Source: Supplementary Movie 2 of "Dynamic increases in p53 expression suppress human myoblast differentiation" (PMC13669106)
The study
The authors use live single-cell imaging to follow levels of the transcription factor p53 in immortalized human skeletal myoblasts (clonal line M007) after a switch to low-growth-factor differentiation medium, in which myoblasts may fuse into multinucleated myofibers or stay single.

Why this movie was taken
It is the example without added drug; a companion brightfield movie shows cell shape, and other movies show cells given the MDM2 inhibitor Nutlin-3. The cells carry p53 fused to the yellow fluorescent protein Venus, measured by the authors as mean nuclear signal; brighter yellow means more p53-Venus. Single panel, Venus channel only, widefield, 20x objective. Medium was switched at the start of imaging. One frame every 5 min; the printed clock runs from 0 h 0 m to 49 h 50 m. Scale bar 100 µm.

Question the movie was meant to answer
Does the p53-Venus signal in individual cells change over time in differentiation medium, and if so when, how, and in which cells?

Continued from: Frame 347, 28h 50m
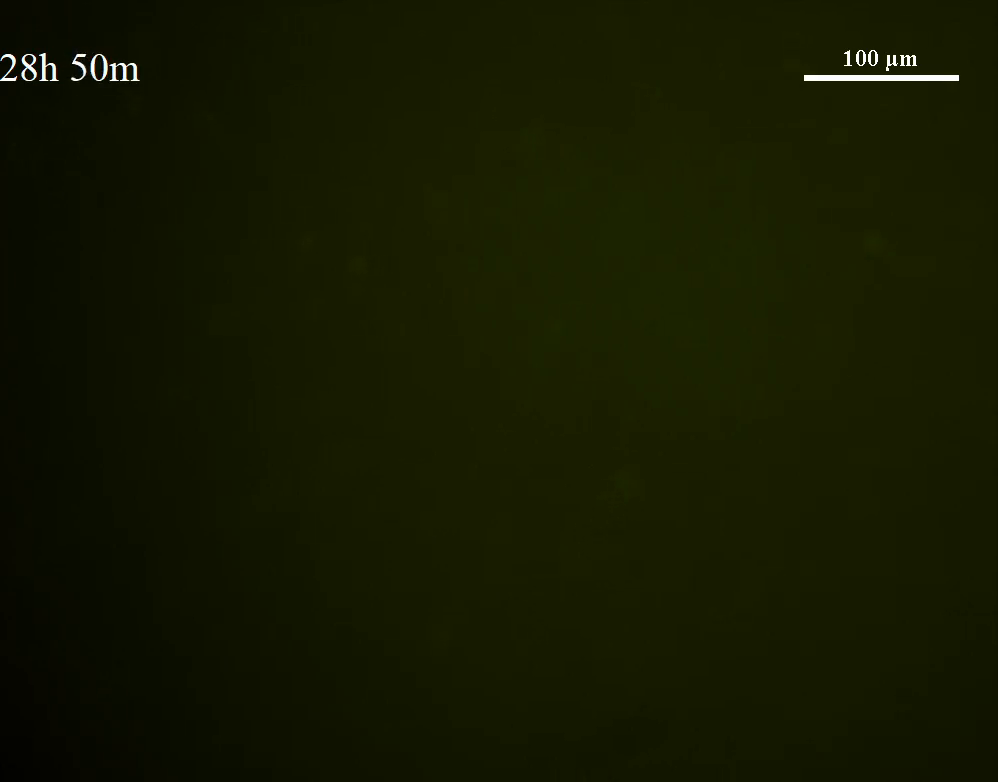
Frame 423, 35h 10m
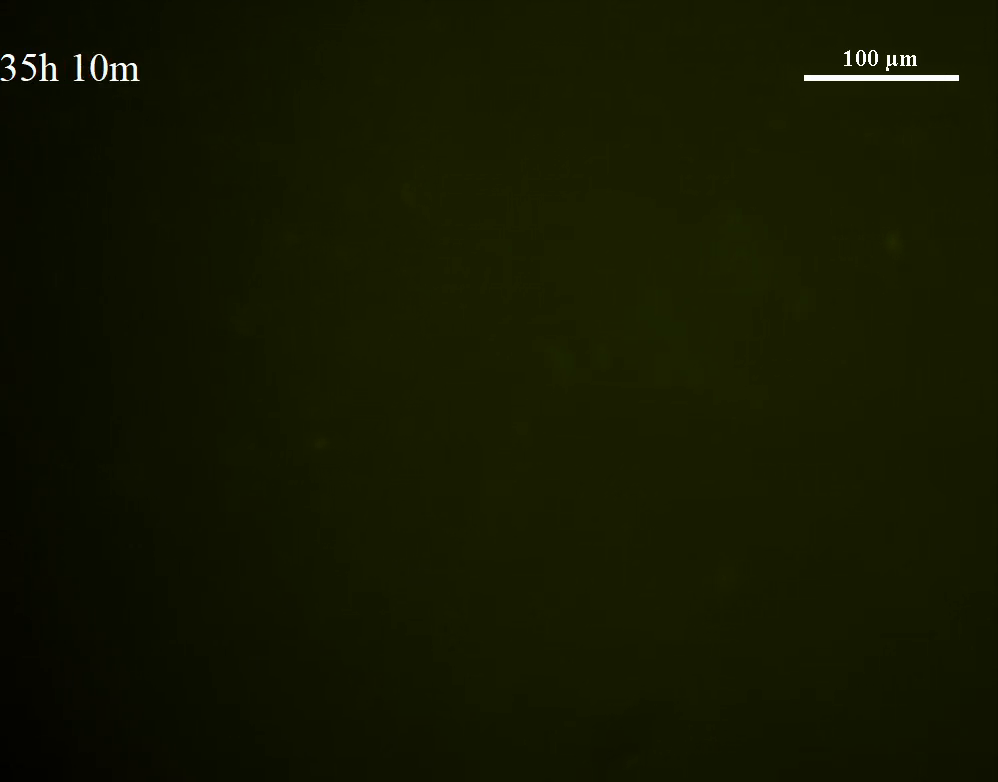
The brightest signal now comes from a dead or dying cell, and there is still no shared p53 rise at 35 hours. The compact body stays visible throughout, moving about 15 µm one way by 30 h 55 min and then nearly 30 µm back, while its signal almost doubles. In the companion brightfield movie it is a dark, lobed, shrunken cell carried over the surface of the layer. Rising fluorescence in a collapsed cell is more likely autofluorescence or condensation than sustained p53 synthesis. The two other collapsed cells weaken by about 31 h, although their remnants stay in brightfield, so their fading is not clearance of p53 by living cells.

Meanwhile the surrounding myoblasts merge into broad, aligned sheets, seen in brightfield, which are probably fused myofibers. These sheets gain no visible signal, so fusion here does not require a large p53 rise. From about 33 h several patches emerge near the middle, over small, unfused cells in a gap between sheets. The clearest strengthens nearly twofold between 32 h and 35 h 10 min. It may be modest p53 accumulation in unfused cells, but these are narrower and thicker than the sheets and so would look brighter anyway.

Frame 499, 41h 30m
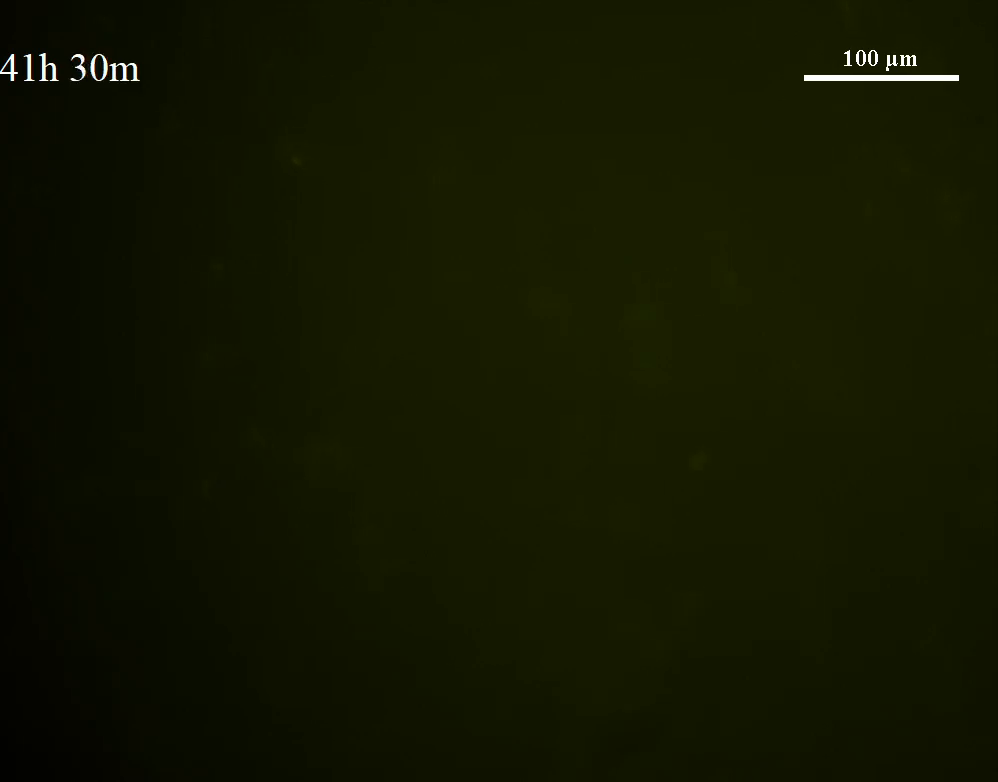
The myofiber sheets stay dark while unfused cells and cell remnants give nearly all the local signals, so there is still no shared p53 rise by 41 h 30 min. The shrunken bright body travels roughly 80 µm in just over three hours, along the margin of a sheet, and leaves the field soon after 38 h 20 min. As a collapsed cell it is probably carried by moving cells beneath it, so neither its speed nor its loss describes p53 in a living myoblast.

In the central gap, the followed patch stays with a single unfused cell in the companion brightfield movie. The cell narrows and rounds, its signal is strongest from about 38 h 30 min to 40 h, and the patch becomes broad and weak after about 41 h. A second patch, in a cluster of unfused cells below, roughly doubles between 35 h 35 min and 37 h 15 min and is lost by 39 h. Both rises last a few hours and are possible p53 pulses, but crowding and rounding are equally able to produce them.

The new small point visible from about 40 h 25 min is a dark, round body beside a spindle-shaped cell, which makes debris or a dead cell more likely than a nucleus gaining p53.

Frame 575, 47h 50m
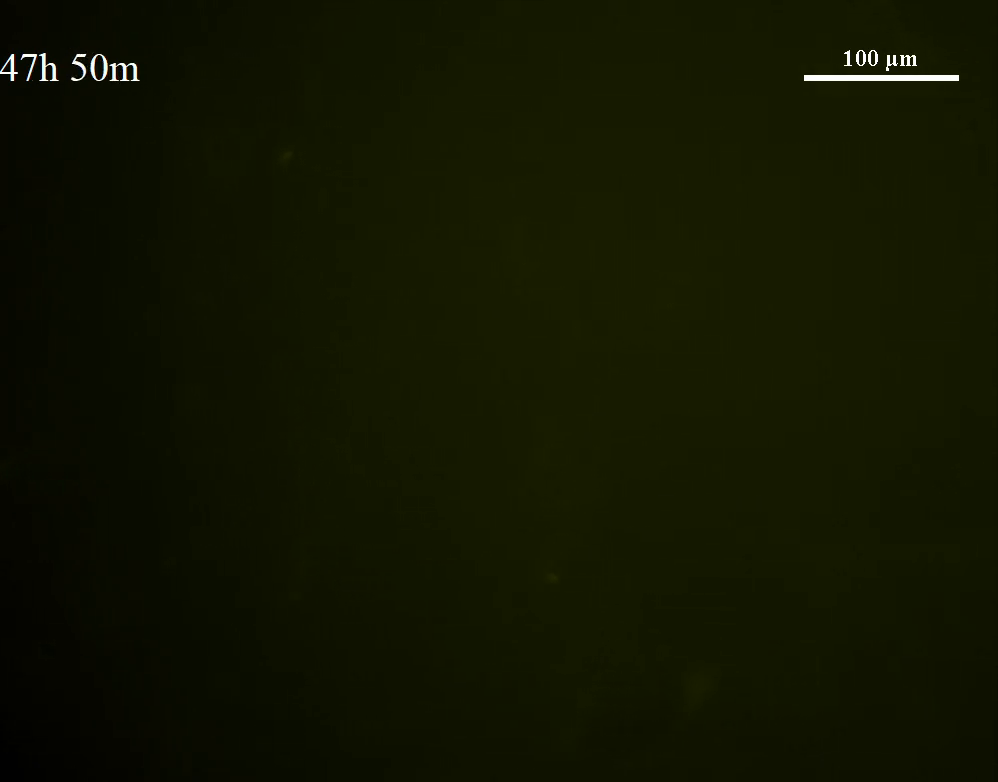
Most of the culture is now myofiber sheet, seen in the companion brightfield movie, and it stays dark near 48 hours; the signals come from round bodies and the few cells left unfused. The small point under 10 µm across is a dark, round body lying on a fiber. It moves roughly 25 µm and drifts back without steadily gaining signal, which fits a cell remnant carried by the fiber.

The spot below the central group is also a round, refractile body, about 13 µm across. It covers roughly 30 µm per hour until about 44 h 40 min and then slows to under 10. Because it never spreads, it is more likely a dead or loosely attached cell carried along than a myoblast anchoring before fusion.

One unfused spindle cell shows how shape drives the signal: it shortens into a compact oval by 45 h 45 min and brightens about twofold, then stretches, moves about 30 µm and dims again by 47 h 50 min. The broad patch clearest at 47 h 50 min follows an oval cell already present at about 45 h, which becomes more refractile as it brightens. The central patches fade by about 46 h 45 min, leaving no sustained p53 rise to report.

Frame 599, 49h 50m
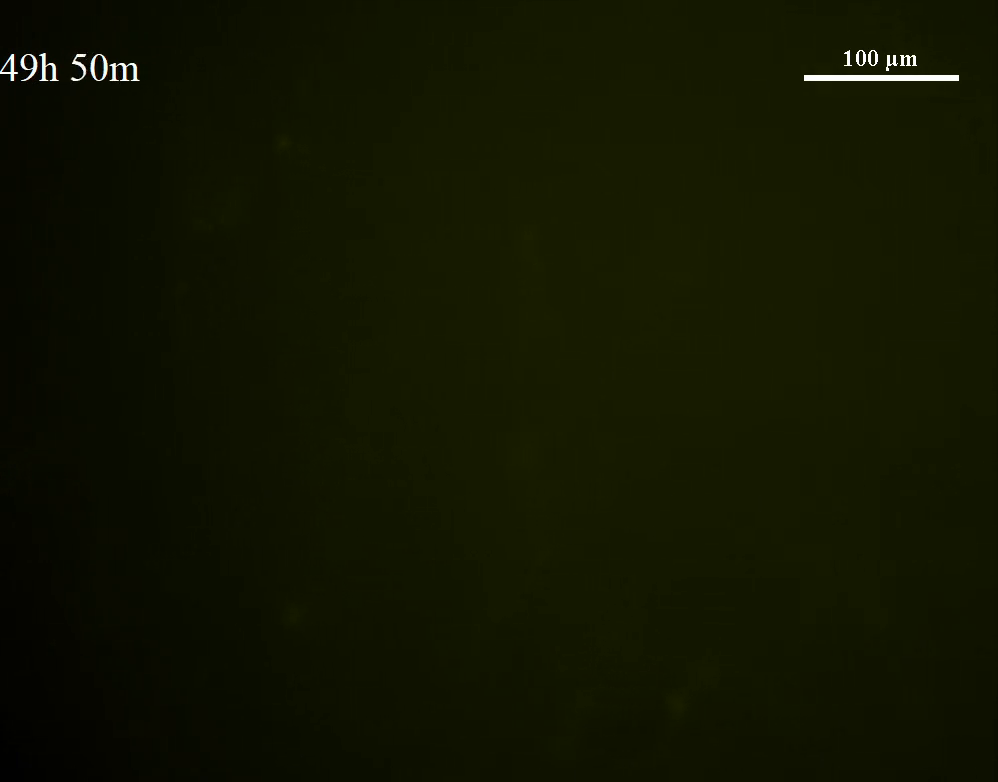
The culture finishes nearly 50 hours in differentiation medium with no shared p53 rise, and what changes at the end is the health of some fibers. In the companion brightfield movie, one myofiber becomes filled with vesicles from about 48 h, and over it a weak, broad glow builds from about 48 h 5 min to the end. Spread over tens of micrometres rather than confined to nuclei, this glow fits autofluorescence or a contracting, thickened fiber better than p53-Venus.

The broad patch of 47 h 50 min sharpens onto a round, refractile cell as that cell shifts. The fainter signal about 28 µm away has no rounded cell beneath it, only fiber, so a division is unlikely. The patch roughly 15 µm across that looks new from 48 h 10 min is the mobile unfused cell again: it dimmed while stretched at 47 h 50 min and brightened on contracting, so it is not a late p53 rise. The small spot that had slowed weakens by 49 h 30 min although its round body is still there.

Without drug, p53 therefore probably stays low in most cells through continued turnover, low synthesis or both. Small pulses remain possible, since this signal also follows cell shape and death.

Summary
Human myoblasts keep p53 low when its synthesis is matched by MDM2-driven degradation; slower degradation or faster synthesis would brighten p53-Venus in the nucleus. After growth factors were withdrawn, no shared rise appeared in nearly 50 hours, whereas in the matching movie with Nutlin-3, which blocks MDM2, nuclei emerge from about 5 to 6 h and tens are bright by 24 h. Most cells here therefore probably kept p53 turnover high, synthesis low, or both. The isolated signals mostly follow cell shape, as the companion brightfield movie of the same field shows. Until about 16 h the brightest spots are dividing cells, which brighten as they round up and return to background as the daughters flatten (1 h 25 min, 9 h 10 min, 12 h 45 min, 16 h 10 min). From about 26 h they are mainly shrunken, dying cells and round bodies carried over the layer. From about 30 h broad sheets, probably myofibers, take over the field in brightfield and stay dark; weak patches remain over unfused cells. In the last two hours one fiber fills with vesicles and gains a diffuse glow.

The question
Partly. The movie shows no large or shared p53-Venus increase: compare 0 h, 9 h 10 min, 22 h 30 min, 35 h 10 min and 49 h 50 min. The flat first 5 h say little, because even Nutlin-3 gives no visible rise that early; after about 8 h they exclude a block of degradation like that drug's. Individual signals do change, out of step, but most are rounding, division or death. The best candidates for real p53 changes are a flat cell from about 24 h to 27 h 30 min, and unfused cells in and below the central gap between about 33 h and 40 h, each lasting a few hours and barely above the haze. Small pulses or slow drifts need nuclear traces corrected for background and cell thickness. Myofiber sheets show no rise, so fusion does not need a large one, but whether unfused cells hold more p53 cannot be settled here.

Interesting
First, dividing cells mimic p53 pulses: at 9 h 10 min and 12 h 45 min the signal rises about fourfold on rounding, and falls back as the daughters flatten, within about one to three hours. Confidence is high that rounding drives it and low on how much is p53-Venus rather than autofluorescence. A nuclear marker, an untagged control line and a volume marker would separate these.

Second, the patch in a flat cell lasts about three hours from 24 h without rounding. A spontaneous p53 pulse, perhaps from replication damage in one cell, is possible; confidence is low. Pairing p53-Venus with a p21 reporter and a DNA-damage marker would test it.

Third, late weak signals sit over unfused cells while the sheets stay dark. In mouse muscle cells, high p53 goes with failure to differentiate (PMC5918193), so unfused cells might retain more p53, or they may simply be thicker. Confidence is low. Staining p53 and myogenin at the end, with nuclei assigned to fused or unfused cells, would decide.

